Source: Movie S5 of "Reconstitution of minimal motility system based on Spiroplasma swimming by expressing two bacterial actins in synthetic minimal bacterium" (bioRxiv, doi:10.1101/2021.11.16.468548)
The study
Spiroplasma are helical, wall-less bacteria with an internal ribbon-like cytoskeleton made of fibril protein and five bacterial actins, SMreB1 to SMreB5. The authors put the Spiroplasma genes, together, singly or in pairs, into JCVI-syn3.0B (syn3B), a near-minimal synthetic bacterium whose unmodified cells are roughly spherical and non-motile, and examine cell shape and behaviour.

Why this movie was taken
It belongs to the part testing ten pairwise combinations of SMreBs, without fibril protein. Four side-by-side panels show four different constructs, labelled by the two SMreBs expressed: 5-1, 5-4, 2-1 and 2-4, from left to right. SMreBs 5 and 2 form one sequence group, 4 and 1 another. The images are greyscale light microscopy, apparently phase contrast, with no fluorescent marker. The printed clock runs from 0.0 to 9.8 s over 295 frames, about 30 frames per second. Scale bar 3 µm.

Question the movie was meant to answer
What shape do syn3B cells have when they express each pair of SMreBs, and what, if anything, do they do over about 10 s?

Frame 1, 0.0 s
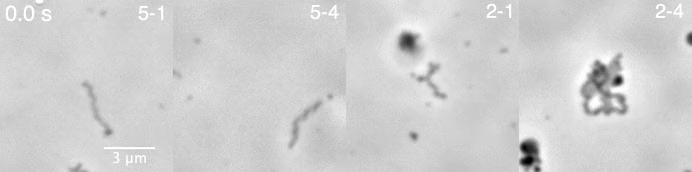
These are syn3B cells, bounded only by a membrane, so with no wall to hold a form they normally round up, and any elongation has to be imposed from inside. Here that job falls to two Spiroplasma bacterial actins per strain. MreB-family proteins are known to polymerize with ATP into filaments that bind membrane. In Spiroplasma, swimming comes from switches in helix handedness that travel along the body, probably driven by SMreBs working with the fibril ribbon. Fibril is absent here, so the experiment asks whether one SMreB from each sequence group is enough to shape the cell, and perhaps to move it.

At the start, all four pairs have cells far from spherical. The 5-1 and 5-4 cells are slender, wavy filaments about 3 µm long; the 5-4 cell bends midway and its density alternates along its length, as expected of a shallow helix, though a flat wave could look similar in projection. The 2-1 cell is a shorter, branched zigzag, and 2-4 is a tangle of undulating strands and loops, possibly several cells or one that failed to separate. Rounded dark bodies near the 2-1 and 2-4 cells may be cells that stayed unshaped. One frame cannot show motion or handedness.

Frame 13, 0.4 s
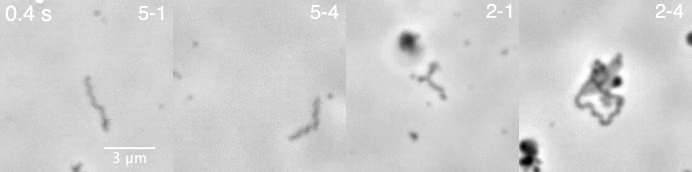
The SMreB pairs are doing more than holding shape: at least two strains reshape within tenths of a second. The 5-4 cell shows it best. Its bend shifts to within a short distance of one end and vanishes by about 0.1 s, leaving a straight rod with regular density beads. By 0.4 s it folds sharply again near the middle, while the segments on either side stay fairly straight. In Spiroplasma, such kinks mark the boundary between helix segments of opposite handedness, so SMreB filaments under the membrane are probably switching here without fibril. Handedness itself is not resolved, and the cell makes no clear net progress.

In 2-4, the free loop is pushed out into new corners while the crowded upper part barely moves, so the bending is local. The loop keeps its fine undulation throughout. The 2-1 cell swings one arm out and back. The 5-1 cell flexes only slightly, which thermal motion could explain.

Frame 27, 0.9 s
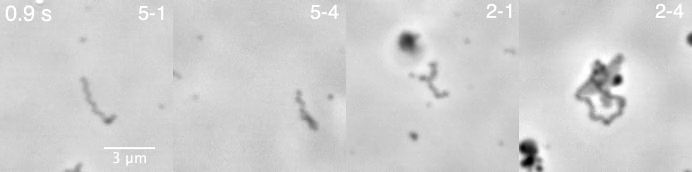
The 5-4 cell bends in succession along its body, rather than at one fixed hinge. From 0.4 to 0.6 s its fold moves from mid-body toward the lower end, lengthening one straight segment at the other's expense. The opposite end then curls into a hook, which is gone by 0.7 s, leaving that half straight and swung to a new angle while the short lower arm folds back. By 0.9 s this end is thick and dark, probably two segments lying side by side. That sequence fits kinks travelling the same way, as in swimming Spiroplasma, although the hook could have relaxed where it formed. SMreB5 and SMreB4 filaments are probably changing twist or curvature locally under the membrane. The cell shifts, but shows no sustained swimming.

The 5-1 cell bends one tip sharply at about 0.6 s and holds it, so my thermal explanation for this strain is now less convincing. The 2-1 cell crooks one arm late, while 2-4 only modestly reshapes its loop.

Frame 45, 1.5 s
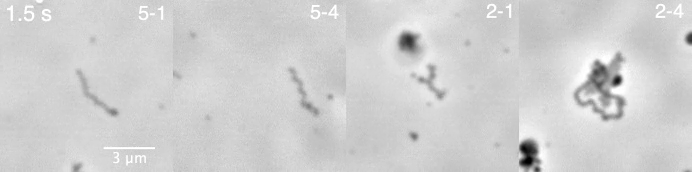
The SMreB5-SMreB4 cell now swims while it bends. Its doubled end shrinks to a dark knob by about 1.2 s and then opens, as if the fold runs off that tip, so the fold is reversible. Fresh bends, turned to alternating sides, appear higher up at 1.1 s and near mid-body at 1.3 and 1.4 s. The last moves down to the lower third by 1.5 s, at roughly 5-7 µm/s, leaving a longer beaded segment behind it. Meanwhile both ends of the cell advance toward the upper end, the centre by about 1 µm in 0.6 s, while a particle stuck beside it does not move. Bends running one way and the body going the other are what kink-driven thrust predicts, so SMreB filaments probably switch in sequence here and push on the medium.

The 5-1 cell loses its hooked tip by 1.1 s and nearly straightens by 1.2 s. It then bends near the same end at 1.3 s, at mid-body at 1.4 s and higher still by 1.5 s. These could be one bend travelling upward, separate bends or passive flexing.

The 2-1 cell straightens its long arm and crooks it again near 1.4 s, while its branched part holds. In 2-4, one side of the loop draws in, then rounds into a wider lobe beside an almost unchanged crowded region. Neither makes progress.

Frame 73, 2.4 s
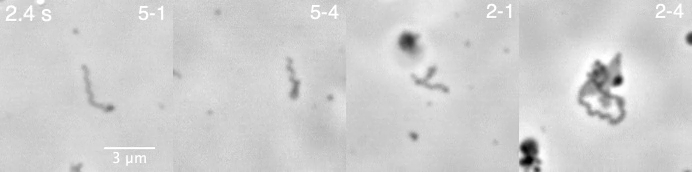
The SMreB5-SMreB4 cell keeps swimming toward its upper end until it folds again. The kink in its lower third reaches the lower tip by about 1.7 s. A shallower bend stands near mid-body by 1.9 s and slides down to the lower end by 2.2 s, so the filament is never quite at rest, although it looks nearly straight and evenly beaded in between. The cell's centre advances about another micrometre over the interval, opposite to the bends and along its own axis, while stuck particles stay still. By 2.3-2.4 s the lower end is compact and dark, probably doubled on itself as at 0.9 s. Folding at the end where kinks arrive suggests that some kinks sharpen there into a complete fold instead of running off, though two episodes cannot establish a rule.

The 5-1 cell straightens by 1.8 s, then bends in its lower half, sharply by 2.1 s. The bend ends up nearer that tip, opposite to the earlier upward order, so any travelling bend has no fixed direction here.

The 2-1 cell flexes its long arm into a V at 2.2 s and reopens it by 2.4 s. In 2-4, the loop's free margin pushes out, draws in toward an inner strand near 1.9 s, then spreads again, while its crowded part holds. In these two strains bending remains local and reversible, without swimming.

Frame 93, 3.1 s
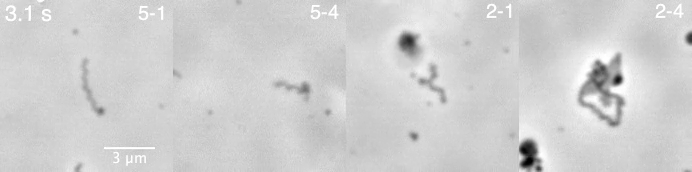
The SMreB5-SMreB4 cell folds almost completely and then reopens within about 0.7 s, and stops advancing while it is folded. By 2.6 s its doubled end has opened into a small loop, with two short arms crossing above it. This confirms that the thick, dark end is the filament folded back on itself. The arms are now nearly equal, so the fold has probably moved from near the end toward mid-body, opposite to its earlier travel. A loop closed by a crossing is what a flexible rod forms when twist is converted into coiling, so SMreB filaments may be changing twist as well as curvature. The cell is a compact clump at 2.7-2.8 s, though tilting could exaggerate this, then a V at 3.0 s. By 3.1 s one arm is extended and the other end is still folded. The extended arm emerges on the side where the upper, leading arm was last seen, so the leading end is probably still in front. The cell's centre falls back by about half a micrometre, partly because the body gathers around its rear half.

The 5-1 cell hooks its tip briefly, then relaxes into a gentle arc. The 2-1 cell swings its long arm and bends it into a zigzag, while 2-4 draws its loop to a point late in the interval.

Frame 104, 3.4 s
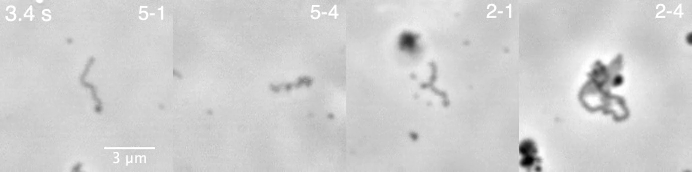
The SMreB2-SMreB4 structure now shows its clearest local bend. The loop's nearly straight free margin kinks inward within about 0.1 s, and the indentation nears the inner strand by 3.2 s. This divides the outline into a rounded lobe and a narrower, still undulating lobe that swings outward by 3.4 s. The crowded region barely moves, so this is not whole-body drift. Probably SMreB filaments changed curvature at one site and the connected strand was carried along.

The 5-1 cell sharpens its arc into a mid-body V by 3.2 s. The bend shifts into the lower third by 3.3 s and flattens, then a new one appears in the upper half by 3.4 s. This strengthens the case for travelling bends, though separate bends remain possible.

The 5-4 cell projects a short arm from its folded end, then brings it back alongside. The resulting rod is thicker in that half and shorter than the relaxed cell, so it is probably still doubled. The 2-1 cell changes little.

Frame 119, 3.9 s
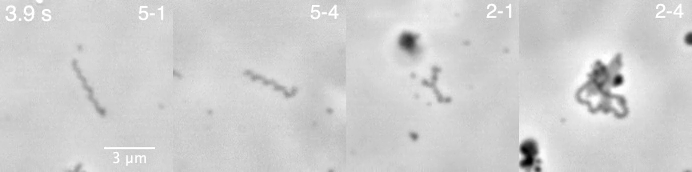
The SMreB5-SMreB4 cell gives the best evidence yet for a travelling kink, and resumes its advance as it does so. By 3.5 s it has opened from the doubled rod, and by 3.7 s the main bend lies about a third of the way from its left end. The bend then moves steadily toward the other tip, reaching it by 3.9 s, lengthening the straight, beaded segment behind it while the segment ahead shortens. That is nearly 2 µm in roughly a quarter of a second, about 7 µm/s, somewhat below the 10.3 µm/s reported for Spiroplasma kinks (PMC6244147). SMreB filaments are probably switching state successively along the membrane, without fibril, though the bands do not resolve handedness. The cell's centre shifts about 1 µm left over the interval, opposite to the kink. Unfolding explains part of that, but both tips move left while the kink passes, as thrust would predict and straightening alone would not. If the left end is the former upper end, kinks still run from the leading end to the rear.

The 5-1 cell loses its bends by about 3.6 s and stays nearly straight and beaded, apparently a pause. The 2-1 cell bends its lower arm close to the branch at 3.8 s, and the bend shifts toward the free tip within about 0.1 s, perhaps a short travelling bend too. In 2-4, the rounded lobe puckers around an almost unchanged crowded region.

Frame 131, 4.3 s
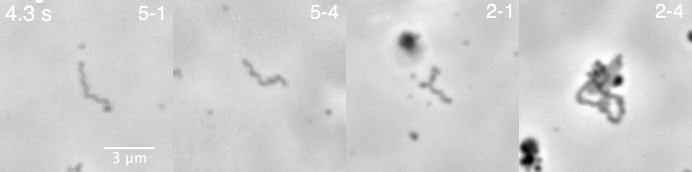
The SMreB5-SMreB4 cell starts new bends from the opposite end as soon as the last kink has run off its tip. The left end bends at 4.0 s while the right tip straightens. That bend shifts inward to about half the length, then flattens, leaving a straight, beaded rod by 4.2 s. A second bend follows near the left end and reaches mid-body by 4.3 s, when another appears closer to the right tip. With the short segment between them, the two resemble the kink pairs of swimming Spiroplasma, where the middle segment has the opposite handedness, though handedness is unresolved here. Repeated left-to-right travel suggests a directional bias in SMreB switching. The cell goes on moving left, its centre by roughly half a micrometre, partly because the body is bent at the end of the interval.

The 5-1 cell ends its pause, bending by 4.1 s and holding an elbow just below mid-body. The 2-1 cell straightens its lower arm. In 2-4, the rounded lobe's margin flattens as the narrow lobe lengthens, perhaps because connected strand is passed between them.

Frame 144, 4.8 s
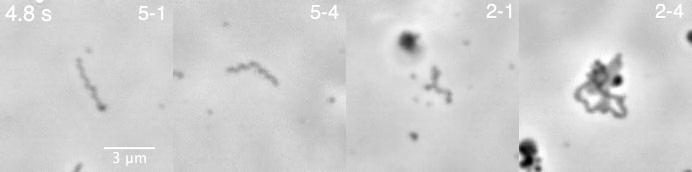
The SMreB5-SMreB4 cell sends another bend along its body in the same direction and again advances. The mid-body bend moves toward the right tip and is nearly gone by 4.6 s. A new bend, turned to the opposite side, appears near the left end by 4.7 s and reaches mid-body by 4.8 s, covering over 0.7 µm in under 0.1 s, so at least as fast as Spiroplasma kinks over this stretch. Meanwhile the body shifts left by about half a micrometre, opposite to the bend's travel, as kink-driven thrust would predict. Comparing similarly extended shapes, the cell has now moved about 1 µm left since 3.9 s, while nearby particles either stay put or wander in other directions. Successive kinks thus seem to be pushing the cell along its own axis, left end first, rather than letting it drift.

The 5-1 cell's elbow moves toward its lower tip, leaving the body nearly straight by 4.7 s, so bends in this strain can also shift along the body. The 2-1 cell crooks its lower arm, relaxes and crooks it again. In 2-4, the rounded lobe smooths, then puckers abruptly by 4.8 s, probably through renewed local coiling, while the crowded region holds.

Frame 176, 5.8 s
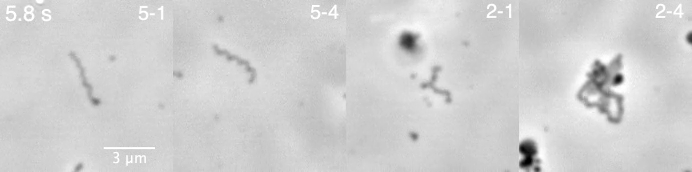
The SMreB5-SMreB4 cell keeps launching bends and makes its largest displacement so far. Its mid-body bend runs toward the right tip by 4.9-5.0 s, while the left end briefly blurs, probably tilting out of focus. Further bends start in the left half at about 5.2 and 5.4 s, turned to opposite sides. At 5.4 s the two flank a short middle segment, and both then run toward the right tip, the second within about 0.2 s. That is what a Spiroplasma kink pair looks like, and fits SMreB filaments switching one way and then back, though handedness is not resolved. Over the interval the cell shifts about 1.2 µm left and upward, opposite to the bends. One loose particle drifts the same way, but others stay put or move the opposite way, so flow does not explain the shift. At 5.8 s the last bend stays broad in the right third, so not every bend runs off the tip promptly.

The 5-1 cell bursts into activity, with an abrupt elbow near mid-body at 5.3 s and several bends at 5.5 s, then nearly straightens. The 2-1 cell repeatedly straightens and recrooks its lower arm, while its branch holds. In 2-4, the rounded lobe narrows as its neighbour lengthens, which would fit strand transfer between them.

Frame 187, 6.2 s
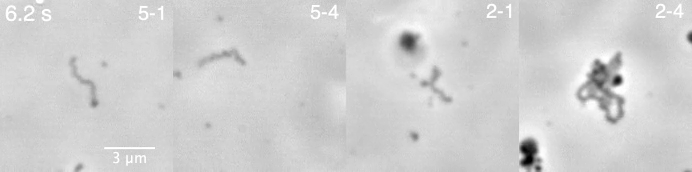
The SMreB5-SMreB4 cell passes another kink along its body in the direction seen before, so the bias has survived the broad bend at 5.8 s. That bend opens as a new one forms near the left end at 6.0 s. The new bend reaches mid-body by 6.1 s and the right third by 6.2 s, roughly 6 µm/s, leaving a longer, straighter segment behind it. This fits SMreB filaments switching state in sequence under the membrane. The cell again shifts left, by about 0.8 µm, its fastest stretch so far. Loose particles around it move in unrelated directions, and stuck ones stay still, so kink thrust is the likeliest cause.

The 5-1 cell stays nearly straight until about 6.1 s, then abruptly takes on two opposed bends, another burst after rest. The 2-1 cell straightens its lower arm while its branch holds.

In 2-4, the rounded lobe's free margin folds inward within about 0.2 s and stays concave. The neighbouring lobe barely lengthens, so this is probably a local change of curvature rather than strand transfer.

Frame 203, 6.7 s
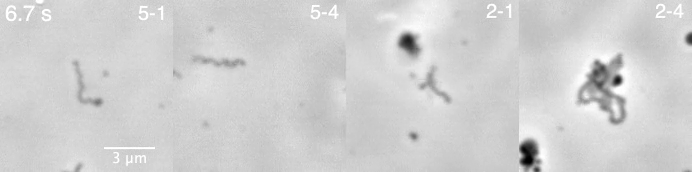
The SMreB5-SMreB4 cell keeps launching bends from the same end. Its old bend flattens, a bend turned to the opposite side appears nearer the right tip at 6.4 s, and by 6.5 s a new one forms near the left end. This new bend reaches mid-body by 6.6 s, near 10 µm/s, and lies as a shallow crest in the right third just before the body straightens at 6.7 s. SMreB filaments are probably still switching in sequence, though this wave weakens as it travels.

Now the cell makes little leftward progress: its right tip stays put while the rest swings, although a loose particle above drifts left by about half a micrometre. The tip may be temporarily stuck to the glass, or weak thrust may be cancelled by chance motion.

The 5-1 cell merges its two bends into an arc by 6.3 s, then concentrates the curvature into an elbow that sharpens to nearly a right angle as it shifts toward the lower tip. The 2-1 arm flexes slightly, and 2-4 only adjusts its lobes.

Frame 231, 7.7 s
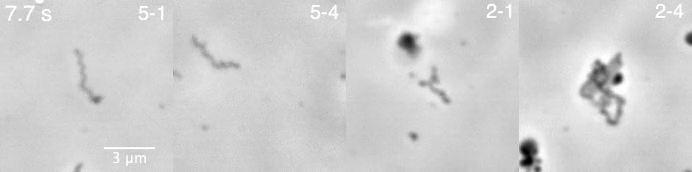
The SMreB2-SMreB4 structure now stores and releases strand within one part of its loop. Its rounded lobe smooths outward by 6.9 s and puckers again by 7.0 s. The narrow lobe's inner margin, thick and dark until then, opens by 7.2 s into a thinner strand that bows outward and widens the lobe. It stays open, with a notch, until about 7.4 s, and is compact and dark again by 7.5 s. The other lobe does not shrink as this one widens, which weakens strand transfer here. Probably SMreB filaments uncoil and recoil the membrane tube locally, though tilting could contribute. The crowded region holds.

The 5-1 cell gives its clearest travelling bend. Its elbow is gone by 6.9 s, when a bend stands near the opposite, upper tip. It reaches mid-body by 7.0 s, the lower half by 7.1 s and the knobbed lower end by 7.3 s, at roughly 4 µm/s, before the cell eases into a shallow curve. SMreB5 with SMreB1 can thus probably pass a switch along most of the body.

The 5-4 cell bends near its right tip, nearly straightens by 7.4 s, and forms a new V near mid-body by 7.7 s. It now gains only about 0.4 µm in nearly a second, so its advance has slowed. The 2-1 cell recrooks its lower arm.

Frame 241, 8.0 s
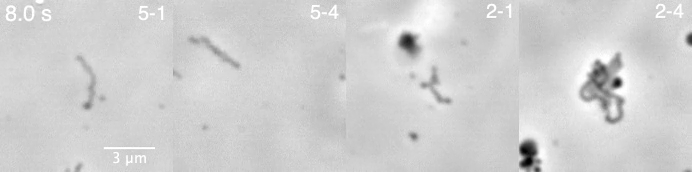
The SMreB2-SMreB4 structure closes a second, neighbouring stretch of its loop, so release and recoiling are not confined to one site. At 7.7 s a thin, faint strand bows out between the rounded and narrow lobes, closer to the rounded lobe than the margin that opened near 7.2 s. It draws inward within about 0.1 s, leaving a deep notch, a smooth rounded lobe and a thick, dark inner margin on the narrow lobe. The narrow lobe's tip then broadens slightly while the crowded region holds. SMreB filaments probably restore local curvature or coiling here, though the strand's faintness suggests that tilting out of focus adds to the effect.

The SMreB5-SMreB4 cell runs its V toward the right tip, nearly losing it by 7.9 s. A new bend stands near the left end at 8.0 s with a straight segment behind the departed kink, so the left-to-right bias persists, without clear progress.

The 5-1 cell straightens by 7.8 s, then bows abruptly in its upper half. The 2-1 cell keeps its lower arm nearly straight, then crooks its tip by 8.0 s.

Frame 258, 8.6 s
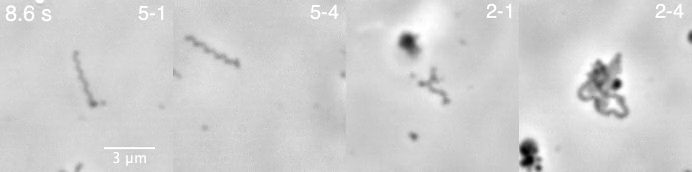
The SMreB2-SMreB4 structure holds its compact state for about half a second, then releases it abruptly. Until 8.5 s the narrow lobe only tapers slightly and its inner margin stays thick and dark. By 8.6 s part of that margin has become a thinner strand bowed outward, and the lobe's tip has swung sideways. The outline is almost the one it took near 7.2 s, so this stretch seems able to switch between the same two states. The rounded lobe and crowded region hardly change, so SMreB filaments probably let go of local coiling here.

The SMreB5-SMreB4 cell sends its new bend to mid-body by 8.1 s, the right third by 8.2 s and near the tip by 8.3 s, at roughly 5-6 µm/s. It then rests as a straight, evenly zigzag filament, so the helical form returns behind the kink. Its right tip barely moves, so this kink produces no clear swimming.

The 5-1 bow gives way to a lower-third bend by 8.2 s, then the cell stays nearly straight. The 2-1 cell straightens and recrooks its lower arm.

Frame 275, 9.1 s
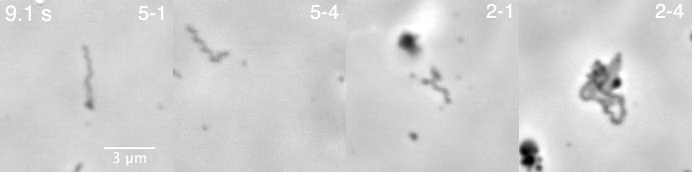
The SMreB5-SMreB4 cell ends its rest with its clearest paired kink yet. A shallow bend forms in the left third at 8.8 s, and by 8.9-9.0 s two opposed bends flank a short middle segment. Both then move right: the leading one runs off the tip, while the trailing one passes mid-body and nears the right quarter by 9.1 s, at about 5 µm/s. Bends keeping company like this favour two linked SMreB switches, as in Spiroplasma's kink pairs, over unrelated flexing, though handedness remains unresolved. The far tip swings in and the cell's centre moves roughly 0.4 µm left and upward, again opposite to the kinks, so the pair seems to push the cell forward, though the bent shape accounts for some of this.

The SMreB2-SMreB4 loop stays open until 8.9 s. Its indented free margin then pushes out, and by 9.1 s the loop is long and narrow, its inner side drawn in and strongly undulating. The crowded region holds, so this is probably local recurving.

The 5-1 cell flexes in its lower half, then straightens. The 2-1 cell straightens and recrooks its lower arm, and its upper branch, usually steady, tips sideways.

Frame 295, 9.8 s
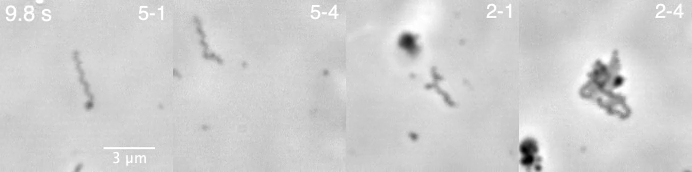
The SMreB2-SMreB4 structure makes an abrupt late rearrangement. It holds its long, narrow lobe, with only slight flexing, until 9.7 s, then within about 0.1 s swings it sideways and throws its margin into tight undulations. A gap with a curled strand end appears beside the rounded lobe, so my "loop" may really be overlapping strands rather than one closed tube, though part may lie out of focus. The tapered projection above turns upright and looks beaded, while the crowded region holds. SMreB filaments probably recoil locally here.

The SMreB5-SMreB4 cell runs its trailing kink to the right tip by 9.2 s. A new bend, turned the opposite way, appears at the left end at 9.4 s, passes mid-body by 9.5 s and nears the right third by 9.6 s. Another, on the original side, follows by 9.8 s. The directional bias thus lasts to the end, although the cell gains almost no further ground in this interval.

The 5-1 cell forms an elbow in its lower half at 9.4 s, then straightens while its lower tip stays put. The 2-1 cell flexes its lower arm and ends with it nearly straight.

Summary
These wall-less syn3B cells are apparently shaped and moved from inside by two Spiroplasma bacterial actins, without fibril. SMreB filaments under the membrane probably hold a fine helical form and change twist or curvature locally.

The 5-4 cell swims. From the start, bends run repeatedly along its body, first toward the lower end (0-2.2 s), then, after a full fold and reopening at 2.4-3.5 s, from left to right (3.6-9.8 s). They mostly average 4-7 µm/s, faster over short stretches, and its zigzag returns behind them. Some come in pairs (5.4, 8.9 s). The cell advances opposite to the bends and along its own axis, at about 1.4 µm/s at 0.6-2.3 s and 3.6-6.4 s, falls back while folded, and slows after 6.4 s. Its centre moves about 7 µm in all, or 0.75 µm/s net.

The 5-1 cell alternates bursts of bending with straight pauses. Several bends run toward its knobbed end, most clearly at 6.9-7.3 s, and it shifts just under 2 µm the other way, too little to separate from diffusion. The 2-1 cell crooks one arm while its branch mostly holds. The 2-4 structure reshapes its loop, abruptly near 9.7-9.8 s, around a stationary crowded region.

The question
The movie answers this partly. All four pairs give elongated, finely undulating cells, probably helical (5-1 and 5-4 at 4.8 and 7.7 s), branched in 2-1 and tangled in 2-4. All reshape within tenths of a second. The 5-4 cell propagates kinks and swims, as its positions at 0.0, 2.4, 4.8, 7.7 and 9.8 s show; stuck particles stay still and loose ones share no common direction, so stage drift and flow do not explain it. In 5-1 progress is doubtful, and 2-1 and 2-4 bend in place. Later work by others reports that SMreB5 with SMreB1 or SMreB4 restores kink propagation and swimming, and that SMreB1 or 4 with SMreB2 or 5 suffices to generate force (PMC13310574), so the 5-1 cell here may simply be a weak swimmer. No control is shown here, but a companion movie of the study shows unmodified cells and cells with SMreB1, 4 or 5 alone as round or oval and not swimming, and SMreB2 alone as a stiff, static, undulating filament. So in 2-1 and 2-4 elongation may come from SMreB2, and what the pair clearly adds is movement. Each pair is one cell or cluster, and handedness is unresolved.

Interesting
1. The 5-4 cell's bends run one way before the fold and one way after it. If the arm that reappears at 3.0 s is the former upper end, kinks always start at the same, leading end, as in Spiroplasma, without fibril. The cell would then have a fixed polarity. I am confident of the direction on each side of the fold, and moderately sure of end identity through the clump at 2.7-2.8 s. In a companion movie tagged SMreB5 lies along the whole body, so polarity may depend on the partner or on filament orientation. Track many cells with marked ends for longer.

2. The 5-1 cell carries a dark knob at the same tip throughout, and several bends run toward that end. It could be unshaped cytoplasm, packed DNA or attached debris; the SMreB2-only filament also ends in a round body. The knob is clear; its identity is a guess. DNA and membrane stains or electron cryotomography would tell, and comparing cells without a knob would show whether it brakes swimming.

3. The 2-1 branch and the crowded 2-4 region persist while neighbouring strands move. They may reflect incomplete division, or adhesion between cells or to glass. Confidence is low. Follow growth from single cells, and test membrane continuity by photobleaching.

